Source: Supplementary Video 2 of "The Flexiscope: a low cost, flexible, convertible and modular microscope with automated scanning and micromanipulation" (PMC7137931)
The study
The authors build a modular microscope from commercial optical and mechanical parts. It can be set up as upright, inverted or upright/electrophysiology, and they test its imaging and motion control.

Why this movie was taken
It tests piezoelectric actuators reconfigured as a computer-controlled micromanipulator holding an electrode (the dark tapered object entering from the left). The manipulator has four axes: X, Y, Z and an approach axis (A) whose angle is set by hand. In this configuration the specimen stage is fixed. The single greyscale view appears to be oblique infrared illumination, with no stain or fluorescent marker. The tissue is probably from the ctenophore Pleurobrachia pileus, a gelatinous marine invertebrate, but the caption says only "a tissue sample". No genotype or drug treatment is given. A white scale bar is shown without a stated length; the frame interval, playback speed and order of commanded movements are not given.

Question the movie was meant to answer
How does the electrode move when driven by the actuators, and how well can its tip be seen and positioned in the tissue?

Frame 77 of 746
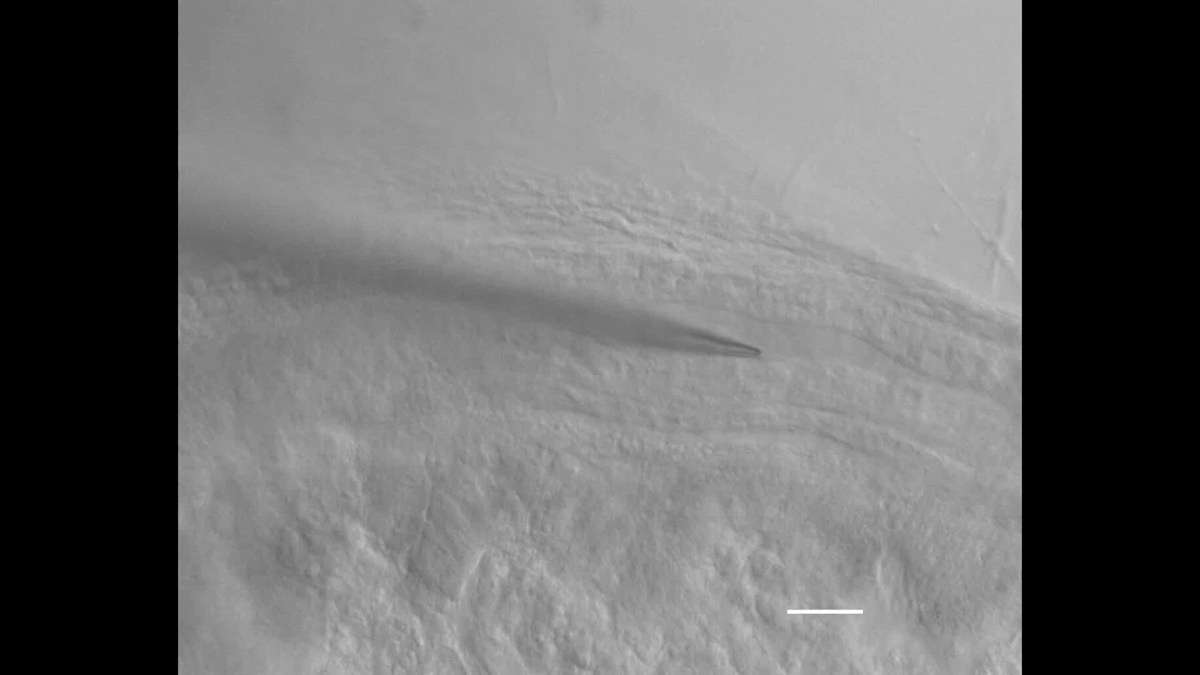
The tissue is probably a piece of the ctenophore *Pleurobrachia*, whose body is mostly water-rich, transparent mesoglea covered by thin epithelia. In ctenophores, long smooth muscle cells and nerve processes cross this gel, while a nerve net beneath the epithelium helps coordinate the ciliary comb plates. Electrophysiologists record from such cells by bringing a fine glass tip against or into a chosen one, so the electrode must advance without tearing soft tissue; this test probes that positioning, with no recording shown.

Here the unstained tissue shows itself through refractive differences. A densely packed, granular cell mass gives way to a curved band of long, parallel strands, probably muscle fibres or the folded edge of an epithelium. Beyond it lies a nearly featureless zone, probably mesoglea or bathing medium, crossed by a few thin, branching processes that could be muscle or nerve; shape alone cannot decide.

The tissue appears intact and undeformed around the electrode. The tip is sharp, lying over the smoother strip between the band's strands, while the shaft blurs as it rises out of focus. No dimple or bent fibre marks contact, so the tip shares roughly the tissue's focal plane, but penetration is not established.

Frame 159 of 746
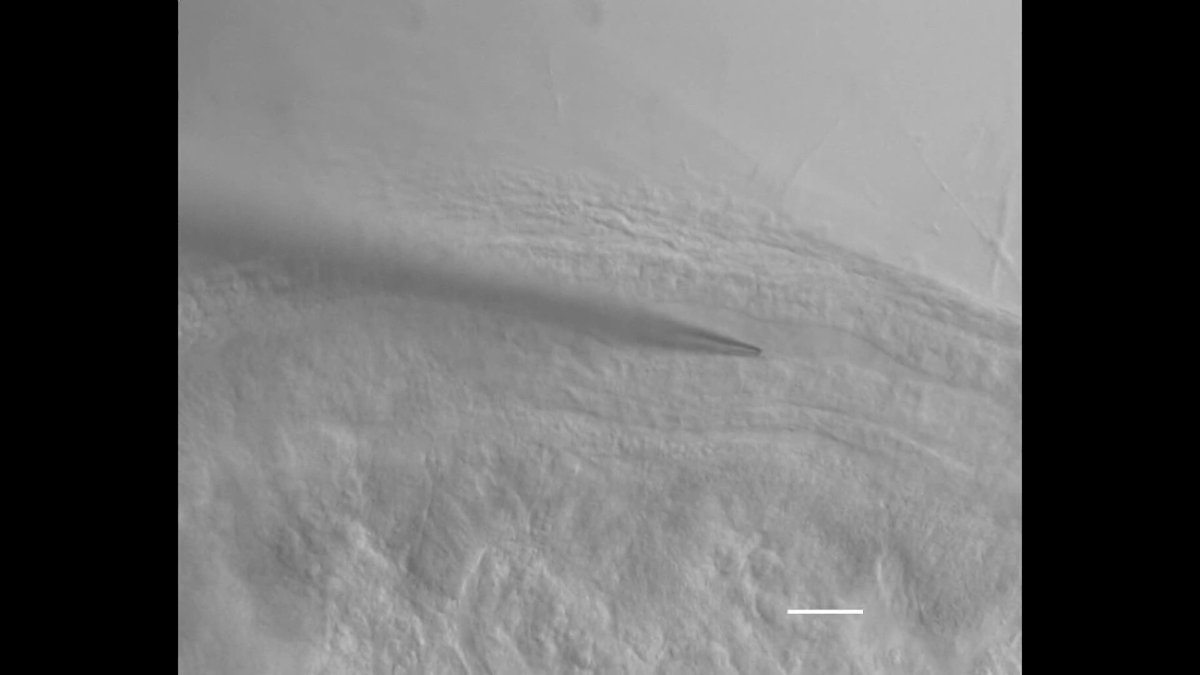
The tissue holds still throughout this interval: the strands of the curved band keep their spacing and curvature, the granular cell mass keeps its outline, and the thin branching processes stay in place without evident shortening. The electrode tip also stays over the same part of the smooth strip, so no clear advance or retraction loads the tissue.

That shared stability matters because a recording electrode must stay fixed relative to its cell; even a few micrometres of drift can tear a membrane or break a seal. In living ctenophores, touch can trigger muscle contraction, but no such response appears here. The tip may be hovering just above the surface or resting too lightly to stimulate the cells. The tissue might also be relaxed or no longer responsive, and stillness alone cannot separate these possibilities or show whether its cells are electrically active.

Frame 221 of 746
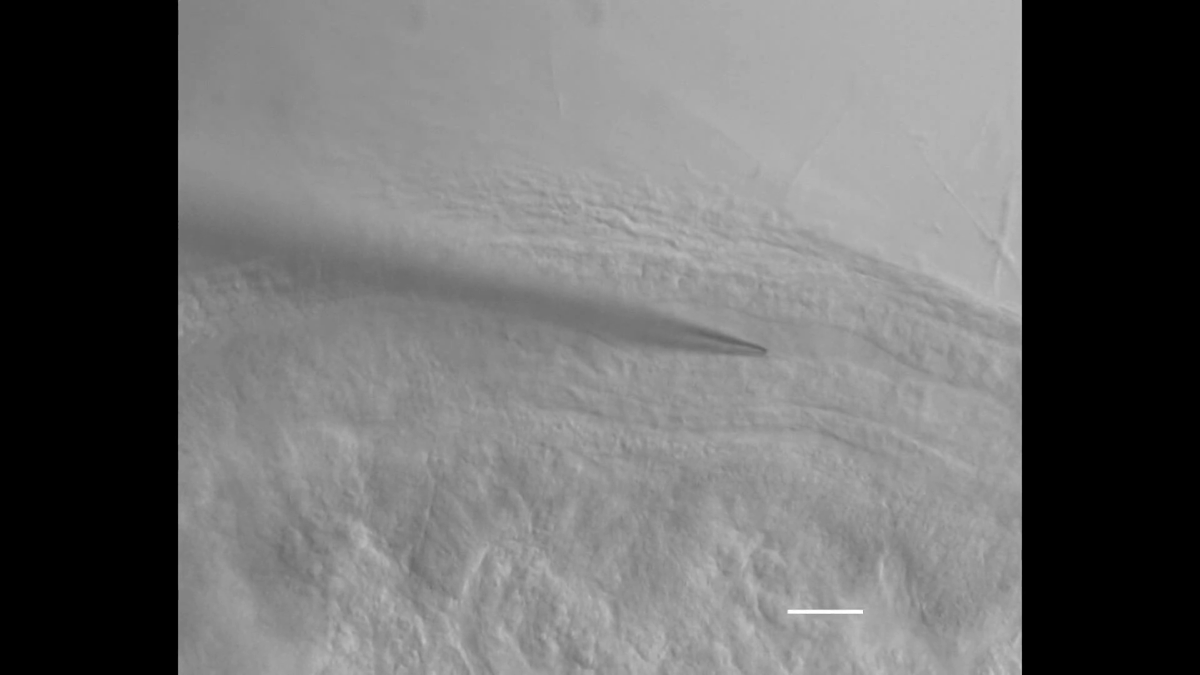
The tissue gives way to the electrode and follows it partway. The tip advances about 0.07 of the scale bar in one short step, between about frames 173 and 200, then pauses. Over the interval, cells and strands beside it shift the same way by nearly 0.04, while distant parts of the cell mass and band shift by roughly 0.025. Part of the tissue's movement is therefore shared by the whole piece and could come from slipping of the preparation or the microscope, but the slightly larger shift beside the tip suggests the glass is pulling on it.

The tissue stays displaced while the tip pauses. Drag through fluid would end when the glass stopped, so light contact with the surface or gel is more likely than a tip hovering free. Because the tip travels further than the tissue in view, it must also slip past it or shear the layers between them.

The probable muscle fibres show no movement of their own apart from this shift, so no contraction is evident. The start and stop fit a commanded step better than slow drift. In a recording, a target cell would be displaced by the approach itself.

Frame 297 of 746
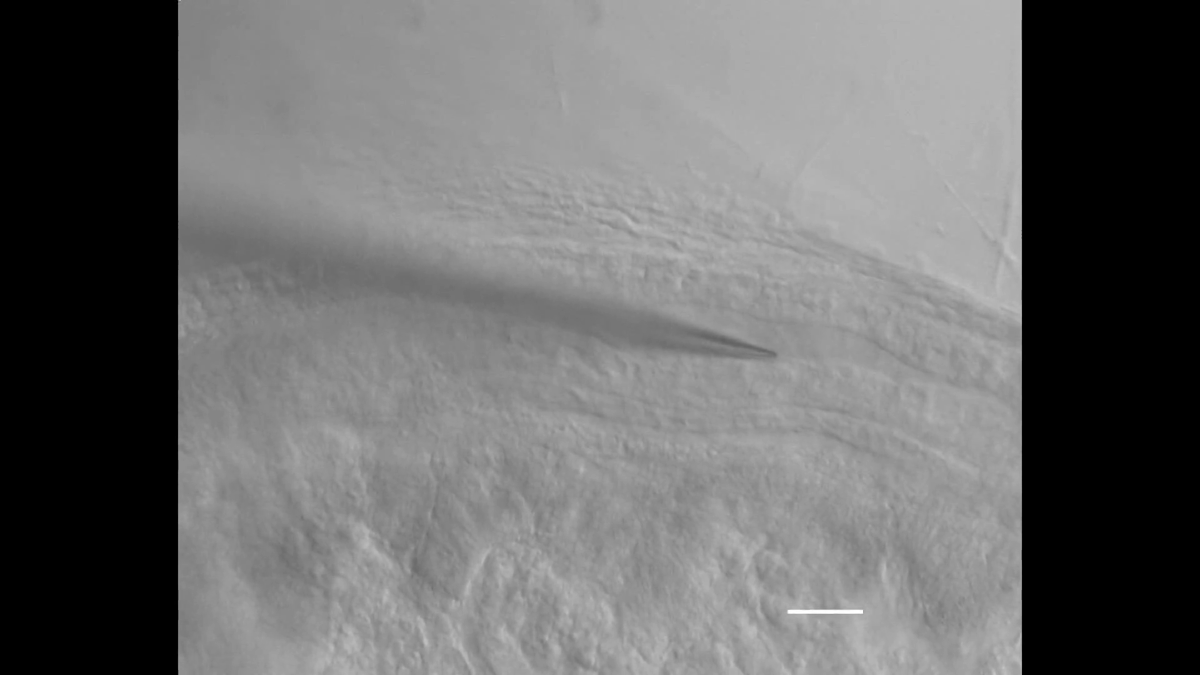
The tissue is now visibly strained around the electrode. The tip advances by about 0.13 of the scale bar in two steps separated by a pause, and cells and strands beside it are carried along by about 0.05, against about 0.03 far away. They also move sideways, toward the granular cell mass, more than the distant tissue does. A displacement that is largest at the glass and fades with distance is what a soft gel and its epithelium would show when pushed or dragged at one point.

This makes contact likely, since a uniform slip of the piece or microscope would move everything equally, and the displacement persists during the pause. The tip still moves more than twice as far as the tissue beside it, so it is not firmly anchored: it probably slides over the surface while dragging it, or cuts through gel that partly follows. In mouse brain, inserting a pipette likewise deforms soft tissue and shifts the target cell (PMC5584670).

The branching processes beyond the band shift slightly with the rest of the tissue and lose some sharpness. The probable muscle fibres neither bunch nor shorten independently, so the movement looks passive. Two separate steps with a rest between them favour commanded motion over mechanical creep.

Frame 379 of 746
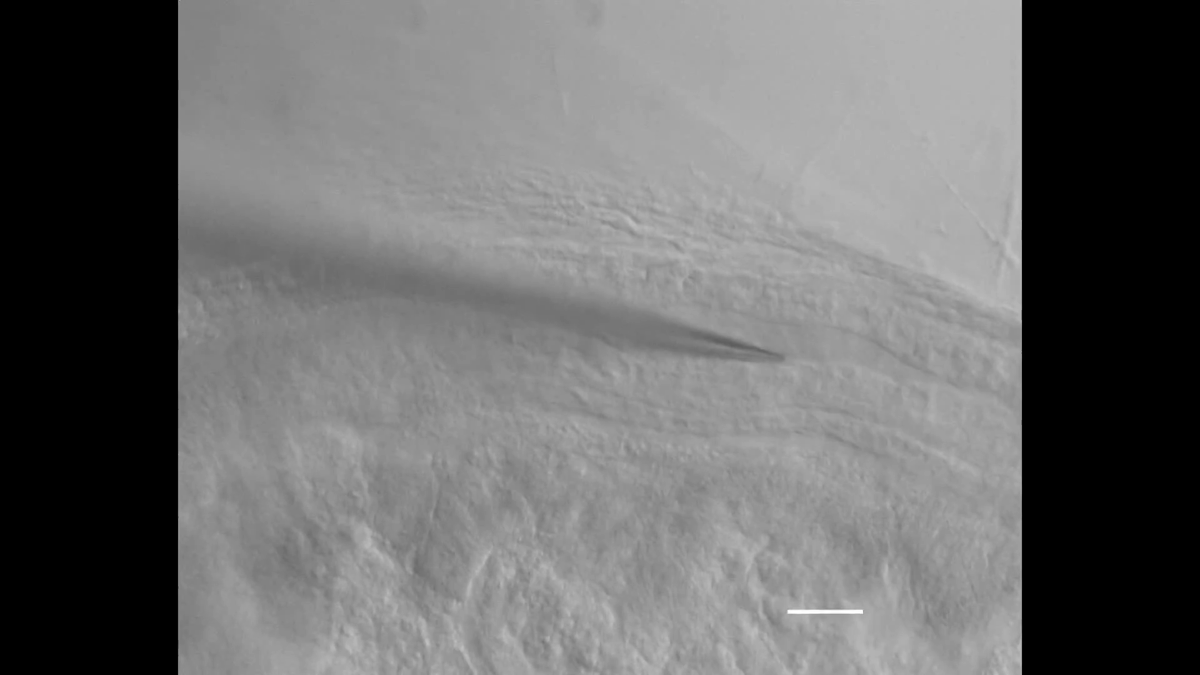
The tissue is stretched further as the electrode advances by about 0.1 of the scale bar, mostly in one step between about frames 325 and 350, with the next step starting as the interval ends. Cells and strands beside the tip follow by about 0.04 and the distant cell mass and band by about 0.02, so the difference between near and far tissue continues to grow. The tip has now travelled about 0.3 scale bar since the first view, while the adjacent tissue has been carried roughly 0.12.

The remaining distance is taken up by slip along the glass or by shear between the tip's depth and the layer in view. That is partial coupling, as expected from a tip rubbing against or pushing through a compliant gel; a cell firmly stuck to the glass would have kept pace.

The tip's outline softens and some fine processes beyond the band fade. Because the shaft rises out of focus behind the tip, motion along the shaft probably also carries the tip deeper, which would blur it and press on the tissue below. A simple focus change could look the same. No fibre moves apart from this pattern, so there is still no sign of a contraction.

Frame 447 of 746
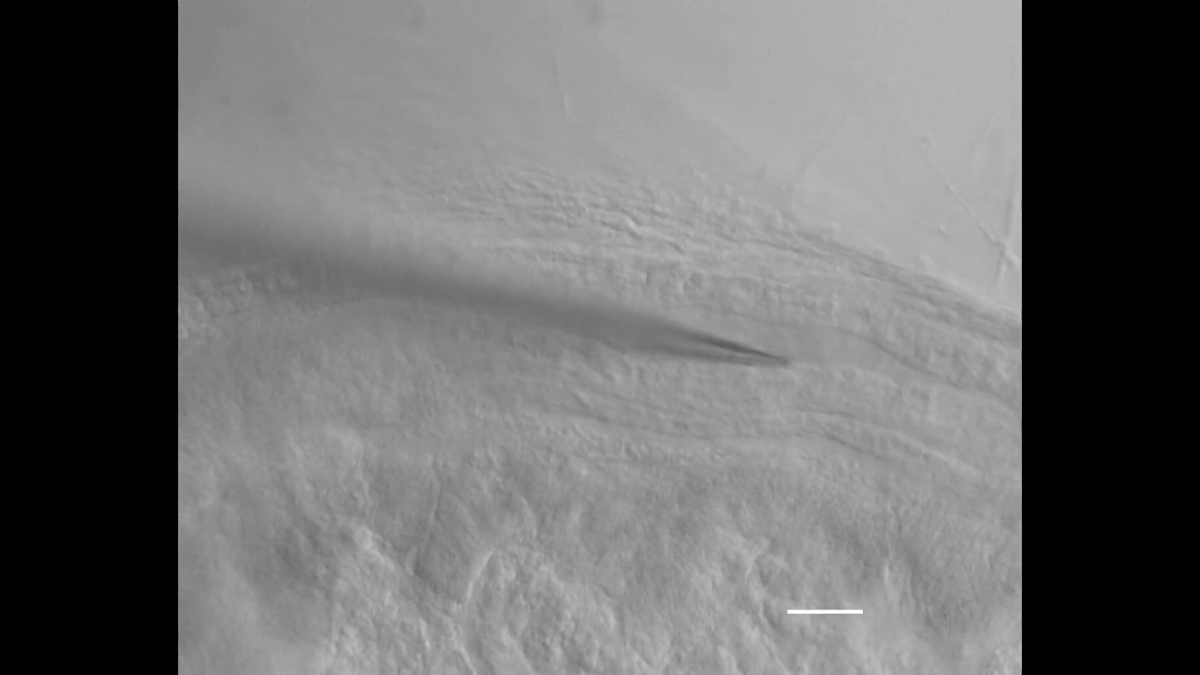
The tissue reaches its greatest deformation as the electrode makes a short step forward, rests, and then jumps sideways within two frames at the very end of the interval, by a few hundredths of the scale bar toward the granular cell mass. The cells and strands below the tip jump with it, and distant tissue responds less at that moment. An immediate, local response of this kind is strong evidence that the glass and tissue are mechanically coupled.

Since the first view the tip has advanced about 0.36 scale bar, the tissue just below it has been carried about 0.15, and tissue far away about 0.09. Near the tip, the strip's lower border is displaced toward the cell mass more than its upper border, so the strip is slightly widened there. The tissue holds its displacement throughout the rest before the jump, as a gel under static load would; moving fluid would not sustain it.

The tip is softer than earlier and the band's outer strands have lost contrast. Small rounded profiles beside the strip's upper border remain visible and could be epithelial or gland cells, but no marker identifies them. A tip pressing down or a shift in focus would each explain the softening. Whether the tip has entered the tissue is not shown, and no fibre shortens on its own.

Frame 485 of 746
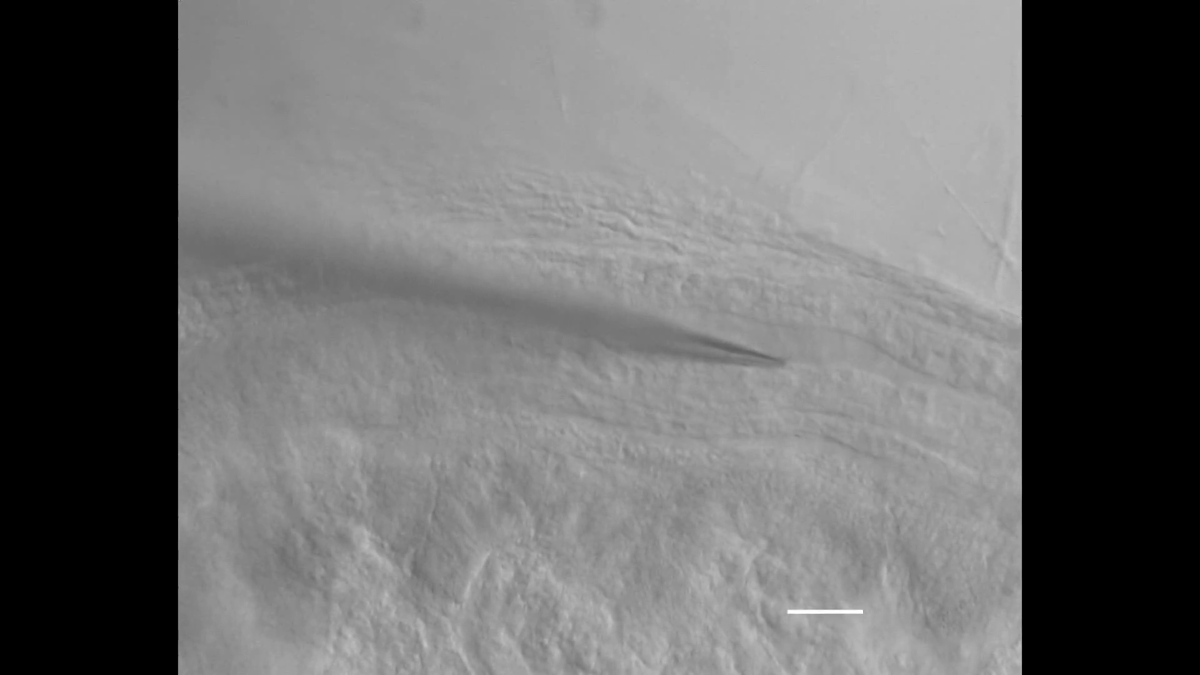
The tissue springs back with the electrode as its direction reverses. The tip withdraws by about 0.04 of the scale bar in one step, between about frames 450 and 470, and the cells and strands beside it move back by almost exactly the same amount. During the advance they had followed the glass only partway, so tip and tissue now travel together with almost no slip. The distant cell mass and band also move back, by about 0.03.

This is what friction or light adhesion would produce: when the load reverses, the strained gel unloads with the glass before the contact starts to slide. A tip free in fluid would have left the tissue behind. No tether or tent is visible, so nothing shows a membrane bound to the glass, and rubbing contact is enough to explain the shared movement.

The return of the tissue looks like passive elastic recoil, because it starts with the tip's step and stops with it; an active contraction would not be expected to follow the electrode so closely. The sideways displacement does not recover yet. The clear step followed by a rest favours a commanded withdrawal over settling.

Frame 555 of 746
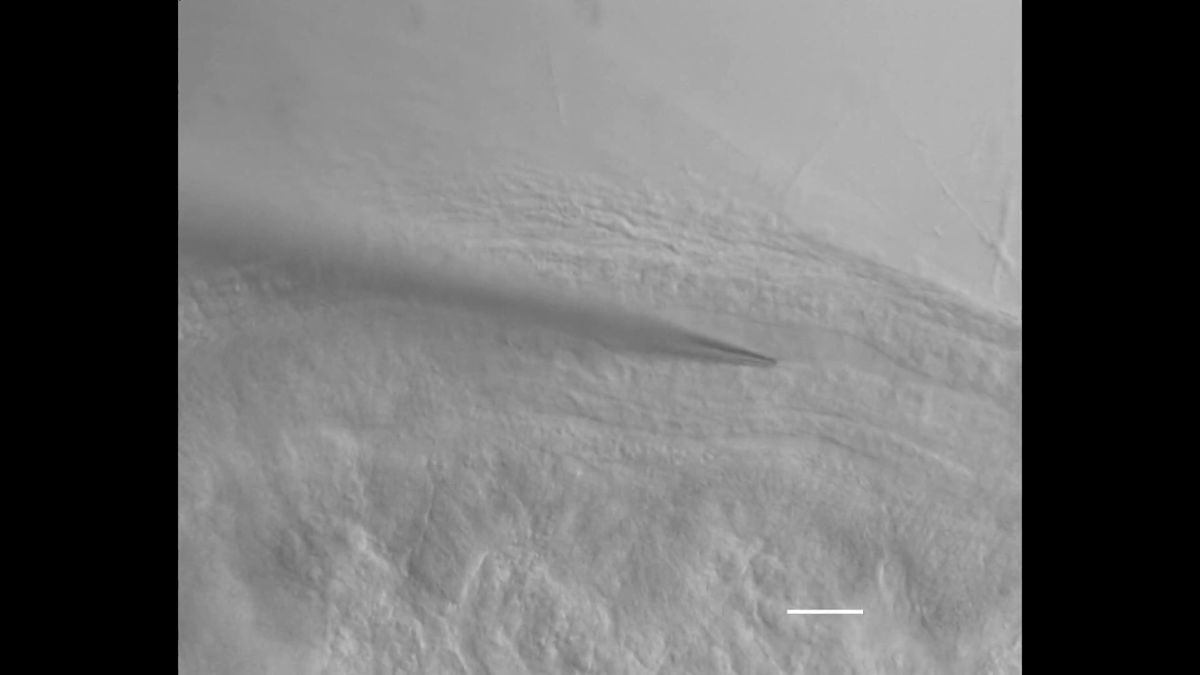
The tissue is drawn back as the electrode retreats. The tip withdraws by about 0.1 of the scale bar in two steps, one between about frames 493 and 520 and one beginning near 541. Cells and strands beside it return by nearly 0.06 and distant tissue by 0.03 to 0.04, and both stop when the tip pauses between steps. The glass now moves further than the tissue beside it, so after the initial shared recoil it has probably begun to slide again.

The forward strain around the tip is being released: the excess movement of near tissue over far tissue, built up during the advance, is shrinking. This matches an elastic gel unloading as the electrode that pushed it retreats. No tether, tent or lasting track marks the vacated path, so there is no sign of a membrane torn or stretched away, although compliant mesoglea could close behind a fine tip.

The branching processes beyond the band regain contrast as the glass backs off, either because the tissue returns toward its earlier depth or because focus changes slightly. The probable muscle fibres move only with their surroundings, so recovery needs no contraction. Repeated steps with rests make a commanded retraction likely.

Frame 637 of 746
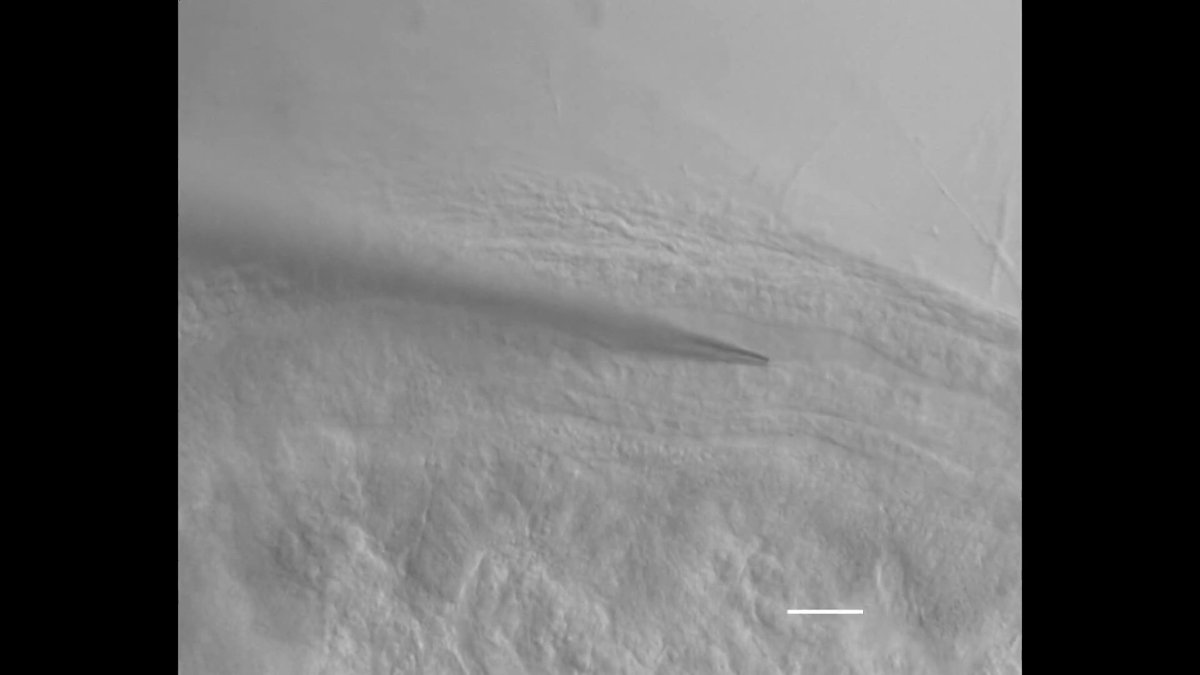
The tissue continues to relax as the glass leaves. The electrode backs off by about 0.09 of the scale bar, finishing one step and making another between about frames 581 and 605, then holds still. Cells and strands beside it move back by about 0.04 and distant tissue by just under 0.03. Along the electrode's axis the tissue near the tip is now back where it was in the first view, although the tip is still about 0.1 scale bar ahead of its own starting place.

This mismatch is hysteresis. The glass slipped forward past the tissue during the advance, so when it reverses, the tissue it drags reaches its old position early. Such behaviour fits rubbing contact better than either a firmly attached cell, which would retrace the tip's path, or a tip free in fluid, which would move nothing.

The sideways shift has recovered only slightly. The tip is sharper than at full advance, and the fine processes beyond the band are also clearer, consistent with less pressure on the tissue or a small focus change. No tether forms and the probable muscle fibres show no shortening of their own. The step and the rest after it fit a command better than gradual mechanical relaxation.

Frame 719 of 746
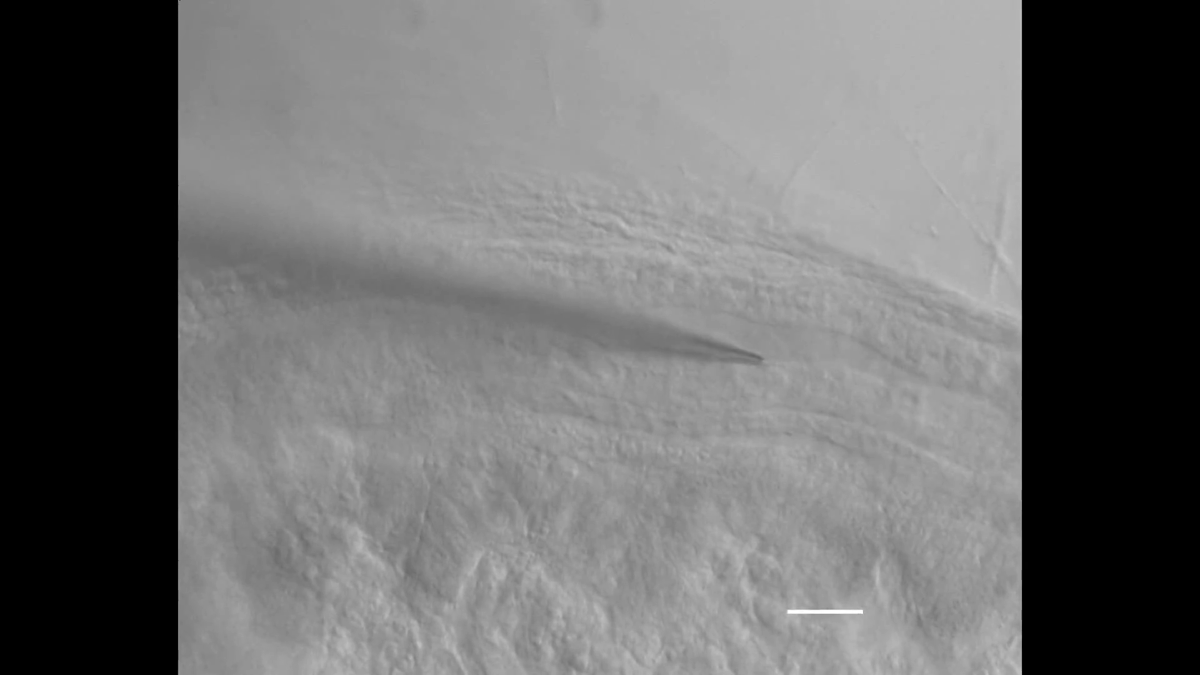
The tissue makes its last small return and then comes to rest with the electrode. The tip slips back by about 0.07 of the scale bar in one step, between about frames 637 and 665, and nearby cells and strands follow by just under 0.03, distant tissue by about 0.02. For the rest of the interval neither moves appreciably. Near and far tissue now share almost the same offset along the electrode's axis, so the local stretch in that direction has nearly gone.

Recovery is not complete. The whole tissue lies slightly behind its first position along the axis and is displaced toward the granular cell mass, a little more so near the tip. Continued rubbing contact, a permanent slip of the loosely held piece or slow drift of the preparation could each leave that offset. No tether or delayed recoil appears.

With glass and tissue both still, their relative position is steady enough to matter for a recording, where even a few micrometres of drift can break a membrane seal. The probable muscle fibres have followed the electrode passively in these observations without a visible contraction of their own; their excitability remains unknown, since no electrical or calcium signal was recorded.

